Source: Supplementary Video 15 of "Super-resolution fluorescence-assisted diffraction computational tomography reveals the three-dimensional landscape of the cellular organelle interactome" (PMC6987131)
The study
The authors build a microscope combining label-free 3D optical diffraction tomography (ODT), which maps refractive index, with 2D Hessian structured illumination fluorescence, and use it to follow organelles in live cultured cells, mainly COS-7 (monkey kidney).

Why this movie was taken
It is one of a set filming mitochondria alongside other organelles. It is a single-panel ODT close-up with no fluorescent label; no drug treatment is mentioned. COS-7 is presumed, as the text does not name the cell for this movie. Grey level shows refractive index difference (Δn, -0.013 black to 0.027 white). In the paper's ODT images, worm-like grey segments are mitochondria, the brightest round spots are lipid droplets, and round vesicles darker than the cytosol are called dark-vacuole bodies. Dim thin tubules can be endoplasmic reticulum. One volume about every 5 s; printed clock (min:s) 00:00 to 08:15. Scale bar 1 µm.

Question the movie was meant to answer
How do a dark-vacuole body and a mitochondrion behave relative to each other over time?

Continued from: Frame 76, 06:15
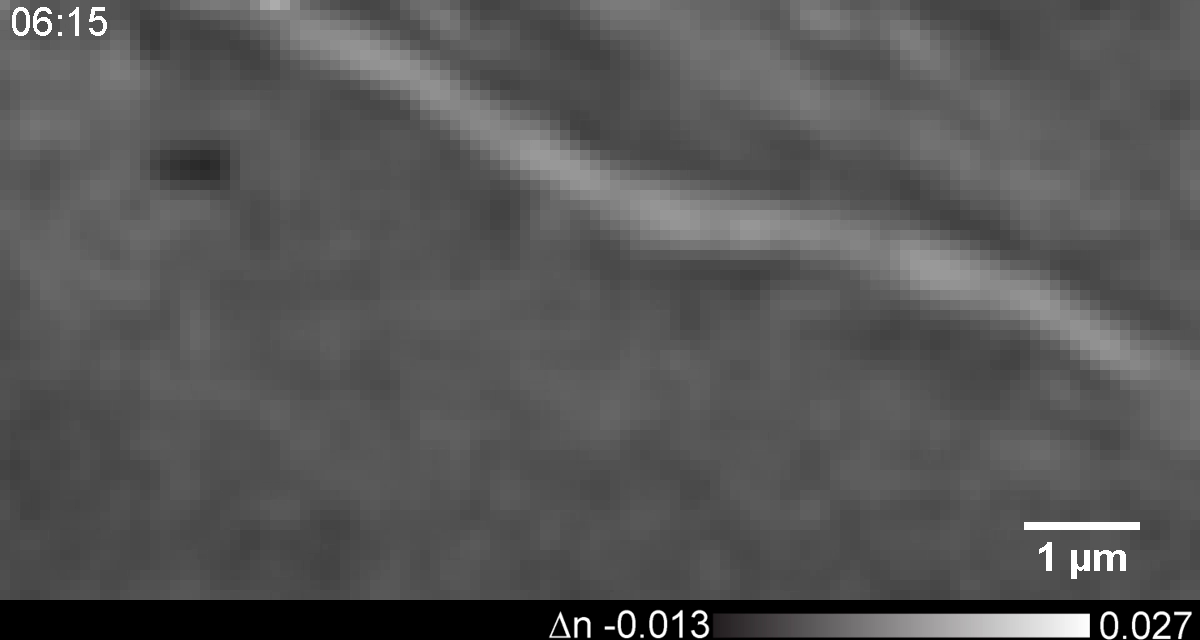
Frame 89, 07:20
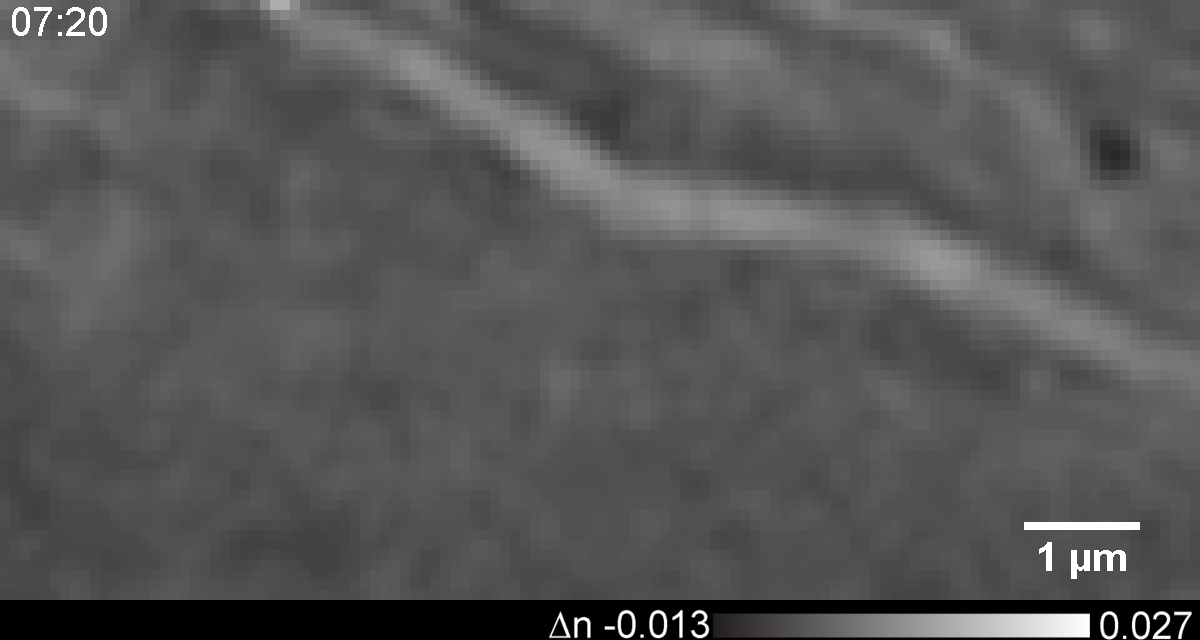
A small vacuole briefly dents the lower mitochondrion, repeating on a smaller scale what the second vacuole did. At 06:45 the vacuole, about 0.45 µm across, sits against the inner flank of the far stretch, and the tubule beside it is cupped outward by about 0.25 µm. By 06:50 the vacuole has gone and the dent has nearly recovered, so the deformation again looks elastic and short-lived. A fainter low-index spot lies against the outer flank of the middle at 06:50, about 3.3 µm away. If it is the same body, it moved at about 0.65 µm/s and crossed over or under the mitochondrion, but two bodies are equally possible. It leaves no clear dent there and is gone by 06:55 to 07:00.

Apart from this the mitochondrion is nearly settled: it stays one continuous tubule, and its middle shifts only about 0.1 µm over 65 s. A kink in its near stretch from 06:20 softens by 07:20 with no vacuole beside it, so cytoskeletal forces or internal tension probably still flex it.

A low-index body touches the edge of view beyond the upper mitochondrion at 06:30 to 06:35. Another small one is visible there by 07:10 and moves about 0.5 µm in 10 s beside a thin curved strand, perhaps ER; the lower mitochondrion, over 1 µm away, does not respond.

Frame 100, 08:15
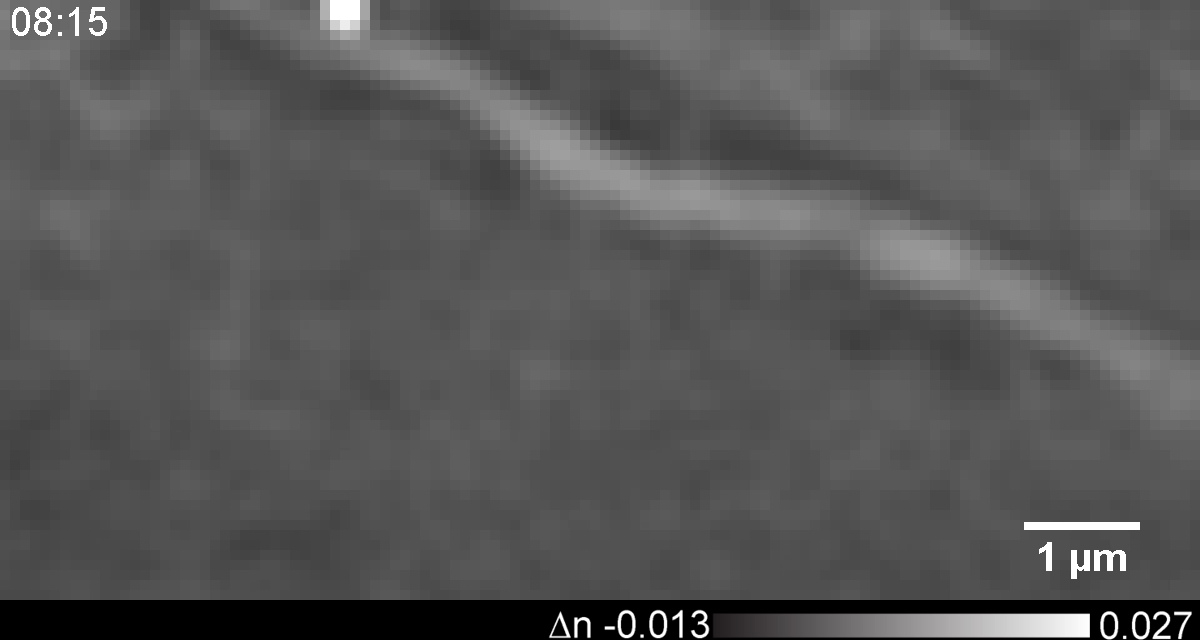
The lower mitochondrion ends the movie as one continuous tubule, so the vacuoles' pushes caused no visible division and the bends were largely reversible. The mitochondrion still flexes gently: its middle bend softens by about 0.1 µm, while both visible ends shift outward by roughly 0.15 to 0.2 µm. No vacuole is seen pressing on the middle or far end, so cytoskeletal forces or internal tension are likely there. A paler neck beside the dense segment at 08:15 remains bridged and is no sign of fission.

The small vacuole beyond the upper mitochondrion's course jitters by 0.2 to 0.4 µm per step until 07:35, then is gone from its place. A fainter low-index spot appears about 3.4 µm along the same strip at 07:40 and moves on slightly by 07:45. If it is the same vacuole it ran at about 0.7 µm/s, within the range of motor transport; otherwise one left focus as another came in. It disturbs the lower mitochondrion little, if at all.

Another low-index body lies on the outer side of the lower mitochondrion's near end from about 08:00 to 08:10 and is gone by 08:15; its part in the local flexing is unknown. A lipid droplet shuttles back and forth along that end, ending about 0.6 µm from where it was.

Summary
Motors probably carry watery vacuoles through the crowded cytoplasm of this presumed COS-7 cell, where a flexible mitochondrion can yield to them. From 00:00 to 03:10 a first vacuole approaches the lower mitochondrion, shuttles beside it with pauses and reversals, then runs back 8 to 9 µm between 02:45 and 03:05. It comes very close but neither visibly dents nor drags the mitochondrion. In other work, purified dynein and kinesin on one vesicle were enough to give such runs, pauses and reversals (PMC10662051).

At 03:10 a second vacuole enters and by 03:15 is between the two mitochondria. As it runs at up to about 0.3 µm/s, the lower mitochondrion cups around it and the bend travels with it, springing back behind. The vacuole stalls from about 03:45 to 04:30, advances again, then creeps out of view by 05:40. At 06:45 a smaller vacuole on the same inner side dents the mitochondrion by about 0.25 µm, and the dent has nearly gone 5 s later. The mitochondrion stays continuous to 08:15. Gaps at 01:35, 02:45 and 06:05 all fill again, so no completed division is shown. Lipid droplets and ER-like strands move or remodel independently.

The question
The movie answers partly. Vacuoles travel along the mitochondrion, sometimes very close, and two appear to push it aside reversibly: the bend tracks the second vacuole from 03:15 to 03:40, appears again at 04:45 and flattens as it leaves (05:20 to 05:40), and a smaller vacuole repeats this at 06:45. The relation is not fixed, because the first vacuole passed close by without visible deformation (02:55, 03:00). The mitochondrion also flexes with no vacuole in view: its far end swings outward about 0.4 µm from 02:50 to 02:55 and again from 05:40 to 05:50.

The travelling bend is strong evidence that the vacuole drives it, but nothing was perturbed. True membrane contact, tethering, ER involvement and the motors remain unresolved. The vacuoles' identity is unknown, and lasting effects on mitochondrial function cannot be judged.

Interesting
First, only vacuoles on the inner side of the lower mitochondrion, between it and the upper one's course, clearly deformed it (second vacuole; 06:45). Those on the outer side did not (first vacuole; 06:10, 06:50). Confinement or a microtubule track pressed against the mitochondrion could explain this. Moderately sure of the difference, from few passages; unsure of the cause. Imaging microtubules and many passages in 3D, with and without nocodazole, would test it.

Second, the mitochondrion recovers within about 5 s behind a running vacuole, yet a similar outward swing and recoil occurred at its far end and middle from 05:40 to 06:10 with no vacuole seen pressing there. Vacuoles beyond the view or microtubule motion could drive it; in frog melanocytes microtubules transmit their jitter to mitochondria (PMC10008531). Moderately sure of the movement, unsure of the cause; a wider field with labelled microtubules would test it.

Third, a ring-like patch with a paler centre is visible at 02:20 to 02:35, before the second vacuole enters; a similar one persists from 03:25, bulges at 03:50 to 04:00 and becomes a pale, still bridged stretch by 05:05. Local swelling, a membrane loop, an adjoining vesicle or tilting could produce it. Low confidence that these are one structure, and a link to the vacuole is unproven; matrix and outer-membrane labels with Drp1 and ER markers would distinguish these.

